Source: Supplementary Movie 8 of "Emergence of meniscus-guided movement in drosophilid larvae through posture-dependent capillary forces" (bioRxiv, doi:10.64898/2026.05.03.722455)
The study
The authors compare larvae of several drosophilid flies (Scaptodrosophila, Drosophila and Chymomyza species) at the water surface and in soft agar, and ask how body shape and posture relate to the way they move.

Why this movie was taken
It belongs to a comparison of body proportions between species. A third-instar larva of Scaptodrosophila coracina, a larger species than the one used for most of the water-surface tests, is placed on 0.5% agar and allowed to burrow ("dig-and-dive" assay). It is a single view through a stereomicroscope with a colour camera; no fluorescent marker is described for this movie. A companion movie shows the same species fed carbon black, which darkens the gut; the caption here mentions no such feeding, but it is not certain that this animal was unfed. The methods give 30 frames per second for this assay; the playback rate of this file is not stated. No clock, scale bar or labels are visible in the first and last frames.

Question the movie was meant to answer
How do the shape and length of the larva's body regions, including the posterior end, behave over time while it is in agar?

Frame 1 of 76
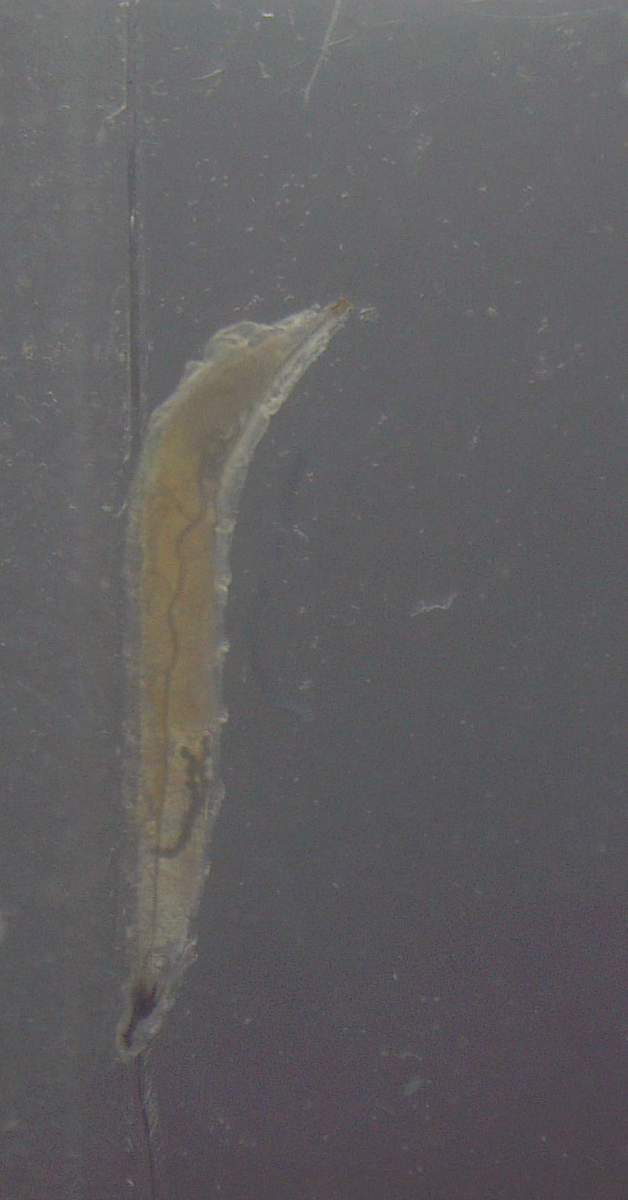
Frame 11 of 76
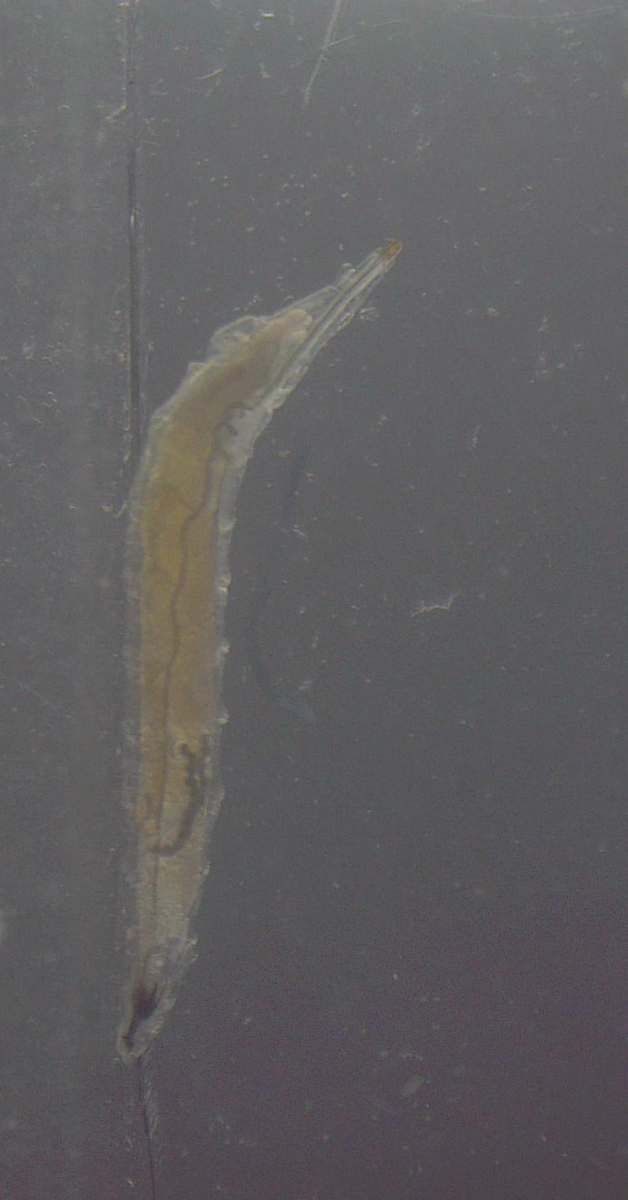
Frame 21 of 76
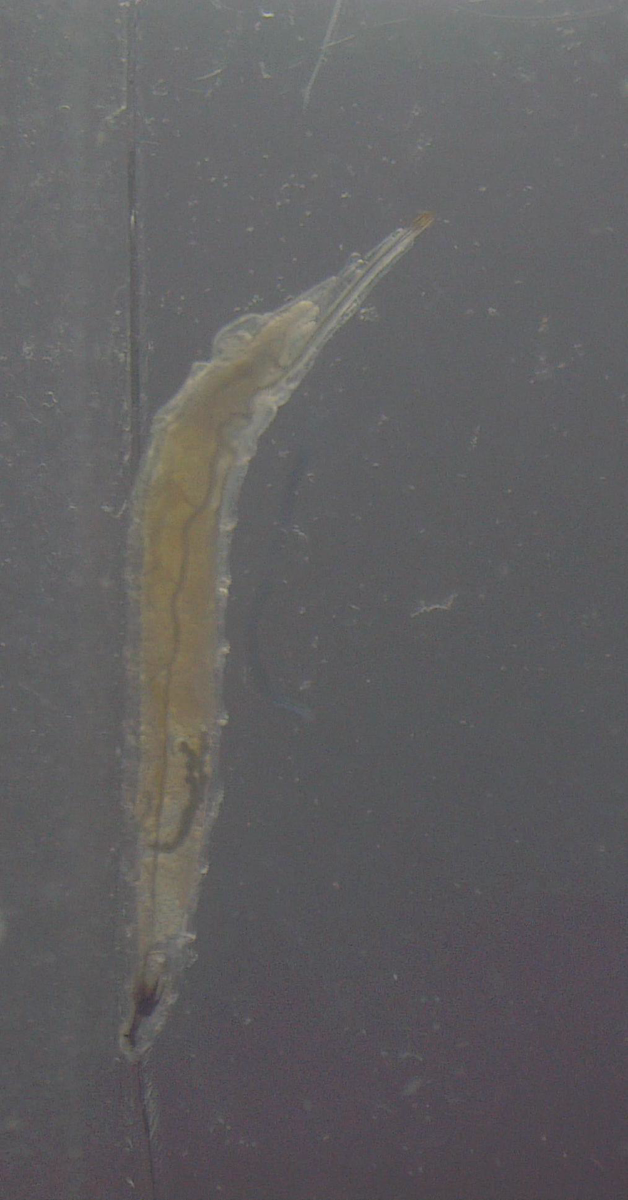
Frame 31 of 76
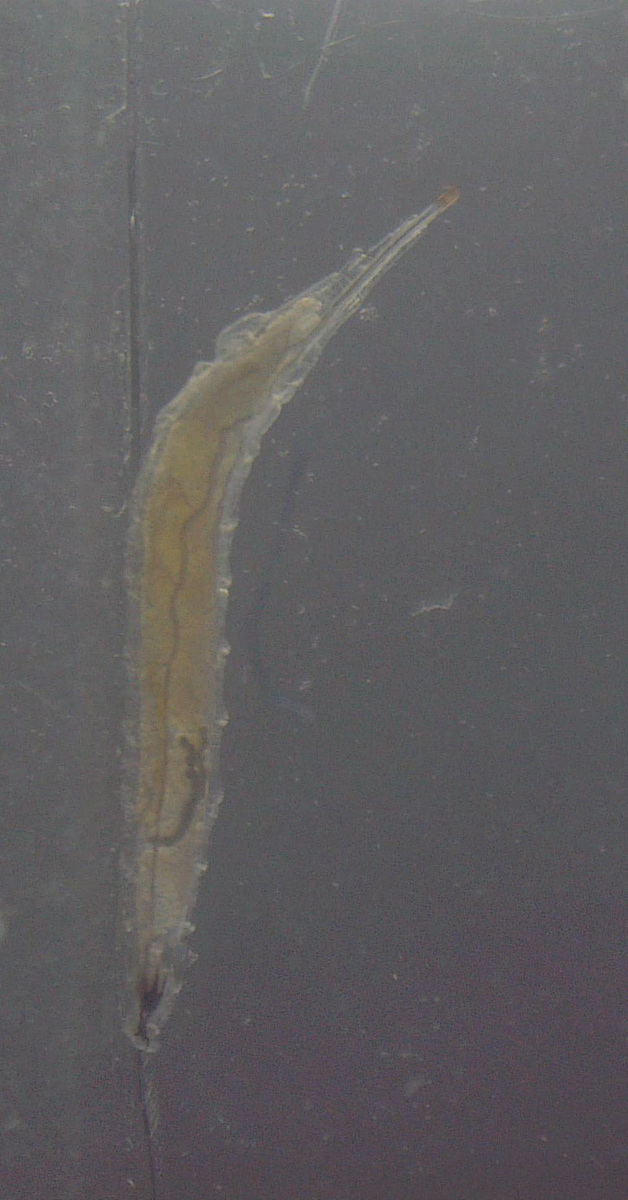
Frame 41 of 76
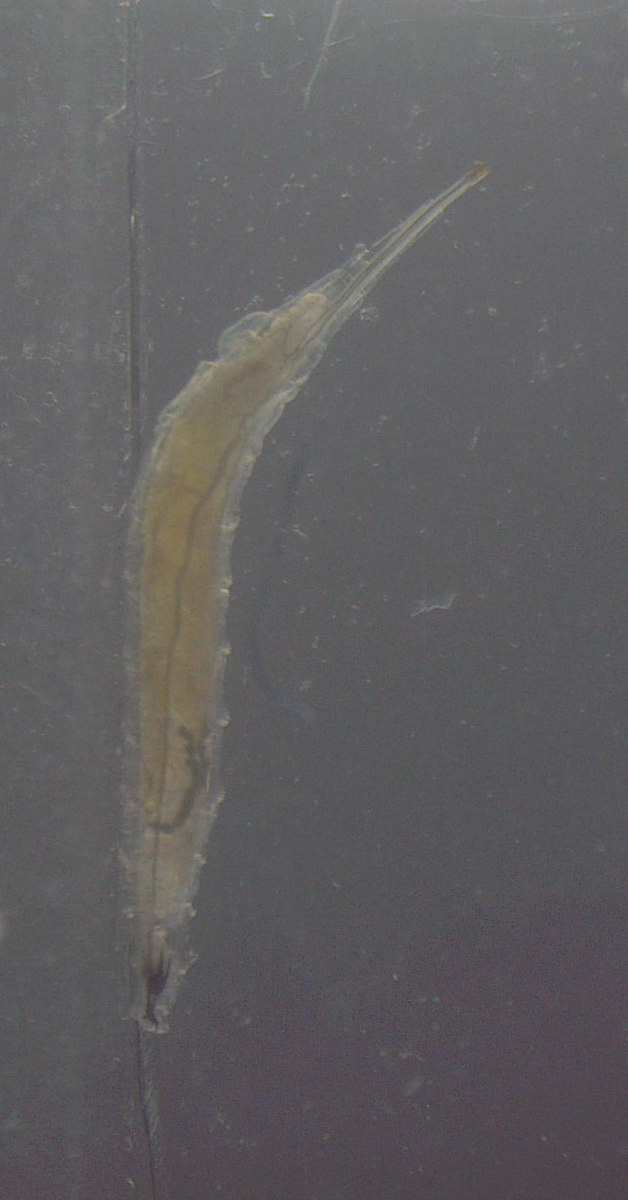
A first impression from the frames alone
The visible airway reserves do not seem to cover the tail's advance, leaving room for stretch or hidden folds. The spiracle-bearing tip advances about a third of the starting body length. Tracheal side branches slide tailward by only about 6% of body length, and trunk waves held about 1%. The visible kinks at the tail base look too small to supply all of the remainder, although folds hidden in the retracted stub at frame 1 cannot be excluded. After the trunk line is nearly straight (about frame 51), the tip still advances. Established knowledge: insect tracheae are lined by cuticle with spiral or ring thickenings (taenidia) that keep them open while allowing some axial length change. Inference: part of the gain is probably axial stretch of the airway, or unfolding of pleats below the resolution here.

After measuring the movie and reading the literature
Airway slack only partly covers tail extension
In one fly larva filmed while its tail shot out, a breathing tube first unwound visible loops at the tail base and then slid backwards inside the body, but in this flat view the two covered only about three fifths of the distance, and whether the rest came from loops hidden in depth, fine pleats, stretch or a change of tilt is untested.

Two tests that would decide the matter could not be run: a 3D or side view of the retracted loops, and taenidial spacing in both states. The result is one extension in one Scaptodrosophila coracina larva, with one of two tracheae traced; neither other movie opened resolves tracheae.

The tail tip advances 275 px, 34% of an 816 px body. Three of three side-branch junctions slide tailward by 7-8% of body length, slightly more than the reader's 6%, while cuticle landmarks hardly move along the body. The reader underestimated the kinks: enhanced frames show distinct S-shaped loops at the tail base in frames 5-21, which open to one bend by frames 25-33 and then vanish.

Supply comes in two stages. Up to frame 31 the tip gains 146 px while the junctions move 10 px or less; loops are opening. In frames 31-61 the trunk shifts about 45 px tailward, along with mouth-hook retraction. This timing fits the paper's anterior-compression model, but what drives the shift is untested.

The budget does not close in the flat image. From the last clear junction to the tip the airway must gain about 217 px. Loops seen in 2D supply about 97 and the slide about 69, leaving about 120 px of the tip's advance, 15% of body length. Waypoint jitter adds only 6-8 px SD, though loop pieces joined wrongly would add more. Part of the deficit appears while loops are still present, so hidden depth coils are plausible. Another part comes after the tube looks straight: the tip outruns three of three junctions by 32-37 px in frames 51-76. That speaks against slack alone.

Other measurements speak against stretch. Trunk contour between the outer junctions changes by 2%; inter-branch spacings disagree between methods; the tube does not thin. Tail tilt could mimic late stretch; the brown cap does not lengthen as tilt would predict, but this ruler is noisy.

So the shortfall is real in projection, the visible reserves are larger than first stated, and stretch is neither shown nor excluded. Slack partly hidden in depth is my preferred account, not a demonstrated one.

The source paper shows this animal in Fig. 5a and asks folding against stretch for the cuticle; I found no tracheal accounting. The nearest opened paper, on tick tracheae, poses coiling against expansion and finds expansion. What is left is the rapid, loop-first sequence in one fly larva.

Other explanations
1. Axial stretch or opening of taenidial pleats in the tail airway, on top of slack (about 35% that it supplies more than 5% of tail-airway length). For: late excess of 32-37 px past 3 of 3 junctions, about 7% of the 450 px path. Against: no established stretch between trunk junctions, no thinning; taenidia not resolved.
2. Tail tilting toward the image plane (about 25% for the late gain). For: single view; about 25 degrees would give 10%; tip blurred early. Against: cap length did not rise and was shortest at the end (15.5 px), though noisy.
3. Tracing or landmark error (about 15% for the late gain, under 5% for the whole deficit). J1 at frame 51 differs by 9-13 px between methods; the excess has the same sign for all three junctions.
4. Drift or splice (under 2%): cuticle bumps almost still.

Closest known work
Nearest: PMC6091150 (opened), tick tracheae. It poses the same alternatives, coiled excess length or expandable wall, and reports wall extension with taenidia almost completely flattened, called the first report of expandable tracheae in arthropods. Left as new here: a movement within seconds in a fly larva, with visible loops paying out before the trunk shifts, in one animal.
PMC4975476 (opened): D. melanogaster; convoluted tracheae when body growth lags, mild in 14% of controls. Slack as growth mismatch, not shown as a reserve for movement.
PMC5584988 (opened): D. melanogaster digging with posterior spiracles as snorkels; no tracheal length accounting in passages read.
PMC9199175 (opened): crawling piston phase, head and tail moving together; tracheae not treated in passages found.
Rat-tailed (eristaline) larvae are the obvious comparison; one search found no open paper on tracheal extension. Older literature was not reachable.

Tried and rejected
Trunk stretch from J1-J2 spacing: +7% beside the tube, gone after extrapolation to the axis, with J2-J3 moving the opposite way in each method; unproven. Thinning: none seen. Cap length as a tilt ruler: too noisy, shorter not longer at the end. First trunk trace ran onto a dark gut tubule in late frames; replaced. Threshold length of the brown tip also caught tail tissue; only its position was used. Loops at frame 1: too dark to trace. Second trachea: not traced.

